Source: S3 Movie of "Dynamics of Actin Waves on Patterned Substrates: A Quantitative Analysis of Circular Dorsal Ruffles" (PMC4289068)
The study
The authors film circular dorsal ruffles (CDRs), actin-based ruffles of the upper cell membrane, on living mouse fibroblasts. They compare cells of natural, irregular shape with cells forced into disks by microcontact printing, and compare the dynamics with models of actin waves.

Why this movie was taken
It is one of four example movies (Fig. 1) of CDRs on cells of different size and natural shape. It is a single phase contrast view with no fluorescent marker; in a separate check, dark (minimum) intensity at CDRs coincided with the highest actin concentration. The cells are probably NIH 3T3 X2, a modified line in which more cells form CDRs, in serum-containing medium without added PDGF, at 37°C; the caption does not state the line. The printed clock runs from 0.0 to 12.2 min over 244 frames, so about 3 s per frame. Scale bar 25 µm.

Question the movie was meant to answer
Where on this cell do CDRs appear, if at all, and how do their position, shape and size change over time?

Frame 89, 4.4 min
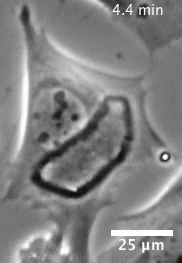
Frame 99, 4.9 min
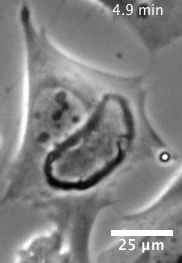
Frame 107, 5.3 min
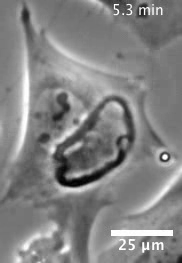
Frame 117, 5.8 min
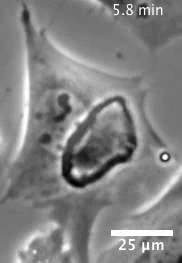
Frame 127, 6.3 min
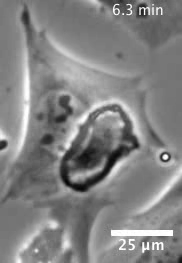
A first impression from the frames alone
A dark inner body grows apart from the wall and then takes over as the ruffle's boundary at the upper end. Seen: a grey interior zone is present by about 4.1-4.4 min and condenses into a distinct dark pool by 5.2-5.8 min. A pale belt separates much of it from the wall at 5.8-6.6 min. It is darkest at about 6.6-7.0 min. At 7.2 min the arch forming the new upper boundary is continuous with this pool, while the old wall outside it pales. By 7.6 min pool and wall form one dark mass. Background: dark intensity coincided with high actin at CDRs in the study. Inference: this could be a second, nested actin assembly zone inside the supposedly depleted interior that replaces the first wall, so closure would not be only inward travel of one front. It could instead be thickened cytoplasm or a phase shadow of a tall fold.

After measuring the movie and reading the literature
Dark core forms inside one closing ruffle
In one ring-shaped ruffle closing on a mouse cell, a dark patch built up inside the ring, apart from its wall, and one side of the wall faded; what the patch is made of was not tested, but thickened or folded cell material is likelier than a second ring of actin.

A circular dorsal ruffle is a ring-shaped wall of actin-filled membrane that rises from the top of a cell, spreads and closes. In one ring in this movie, a dark patch forms inside during closure. The first reader suggested a possible second actin zone that replaces the wall. The test that would decide, actin and thickness imaged together during closure, cannot be run on these data.

The patch is real. Its minimum falls from 80 at frame 97 to 6.5 at frame 139, against a background near 125. Drift, compression and saturation do not account for it. A line at frame 119 crosses wall, pale belt, dark pool, pale belt and wall.

The take-over is half right. On the upper-left flank the wall fades, with a brief recovery at frames 124-128, and by frame 148 the pool's edge, 5-6 µm further in, is left as the boundary. At the upper tip the old wall itself moves inward at about 0.16 µm/s and merges with the pool. It moves about 2.5 times faster during the merger at frames 148-154, so a partial hand-over there, or a tracking hop, remains possible.

I favour thickened cytoplasm or gathered dorsal membrane, at about 55%. The pool starts where granular interior already lay and at first hardly moves. The final body is smooth, rounded and haloed, as expected of something tall. Several measurements count against simple crowding. Total darkness inside the ring falls from 25,800 to 18,000 between frames 94 and 142. The pool shifts 12 pixels at frames 127-136 and later lightens while the ring is still small.

The pool did not recur: 0 of 4 other phase-contrast movies, with about four closings clear enough to judge, mostly by eye. Fading of one wall side with an inner arc taking over was seen in 1 of 4, S11.

The paper uses this movie for ruffle shape. It says fronts with strong halos tend to decay, probably because they are tall, and plots one such decay. A later paper reports collapse without secondary waves and actin-depleted interiors in fixed cells. Dictyostelium cups, however, carry actin to their base.

The failing wall is thus a known kind of event. Only the separate pool, in one ring, was not found described. A second actin front replacing the wall is possible at about 12%, but nothing here tests it.

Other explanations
1. Second, nested actin assembly zone (about 15%). For: dark matches high actin at CDR walls (S2 Fig); the pool is separate from the wall, later moves and then fades. Against: that match was shown at wavefronts, while nucleoli and perinuclear cytoplasm are also dark; the pool is a blurred blob, not a line; LifeAct interiors are mostly dark in S6, though not in closure and with a small bright spot in one.
2. Out-of-focus overhanging lip or fold (about 17%). For: blurred edges; a double lip line and broad grey sheet at frames 128-142 suggest a tilting wall. Against: a bright belt separates pool and wall on most sides; the pool begins (97-112) before the lip visibly tilts.
3. Halo or shade-off artefact alone (about 5%). It explains the pale belt, but halos beside dark walls brighten the interior rather than darken it to 6.5, and S11 and S2 rings look clear inside.
4. Large fluid vacuole (about 3%). Against: fluid should look pale in positive phase; S2's presumed macropinosomes end as bright spots.
Unassigned: about 5%.

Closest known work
Nearest: PMC4289068 (source, opened): same movie; partial decay of tall, haloed fronts is already reported. Left as new: only the separate dark interior body in one ring.
PMC5481797 (opened, passages): CDR contraction and collapse 'without any secondary generation of waves'; interiors actin-depleted in fixed cells; last-stage membrane deformation left out of the model. No such pool in the passages read.
PMC7614961 (opened, passages): Dictyostelium cups close at lip or base and have an F-actin scaffold from lip to base. Other organism, micron-sized cups; shows a base can carry actin.
PMC8355319 (opened, passages): macrophage CDRs corral PIP3/PIP2; no pool in passages read.
PMC3080874 (opened, passages): curved activators and wave theory; nothing matching found.
PMC11507850 (opened, passages): ruffle review; nothing matching found.
PMC9264614 (abstract only): PIP3 gathers inside CDRs.

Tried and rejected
Threshold-and-fill segmentation of S3 lost the upper wall in many frames; replaced by a radial contour, which itself drops the old wall at about frame 146, so later core values are not used. The area-darkness correlation (rho 0.96, 45 autocorrelated frames) is only a shared time trend. An earlier draft called the total darkness level over frames 94-150 and the tip motion free of jumps; the listed numbers do not support either, and both are withdrawn. S11 by threshold: mean core is 7-12 below background at frames 25-41, from 2 below to 24 above at 45-81, then 60 at 89 and 23 at 93 as the ring collapses. Its core minimum falls to 13-18 at frames 29-37 and 23 at 81; I take this as wall pixels because the interior looks clear, but did not verify it, so there is no like-for-like pool minimum in a second movie. Absence in S2 and S4 is by eye only.

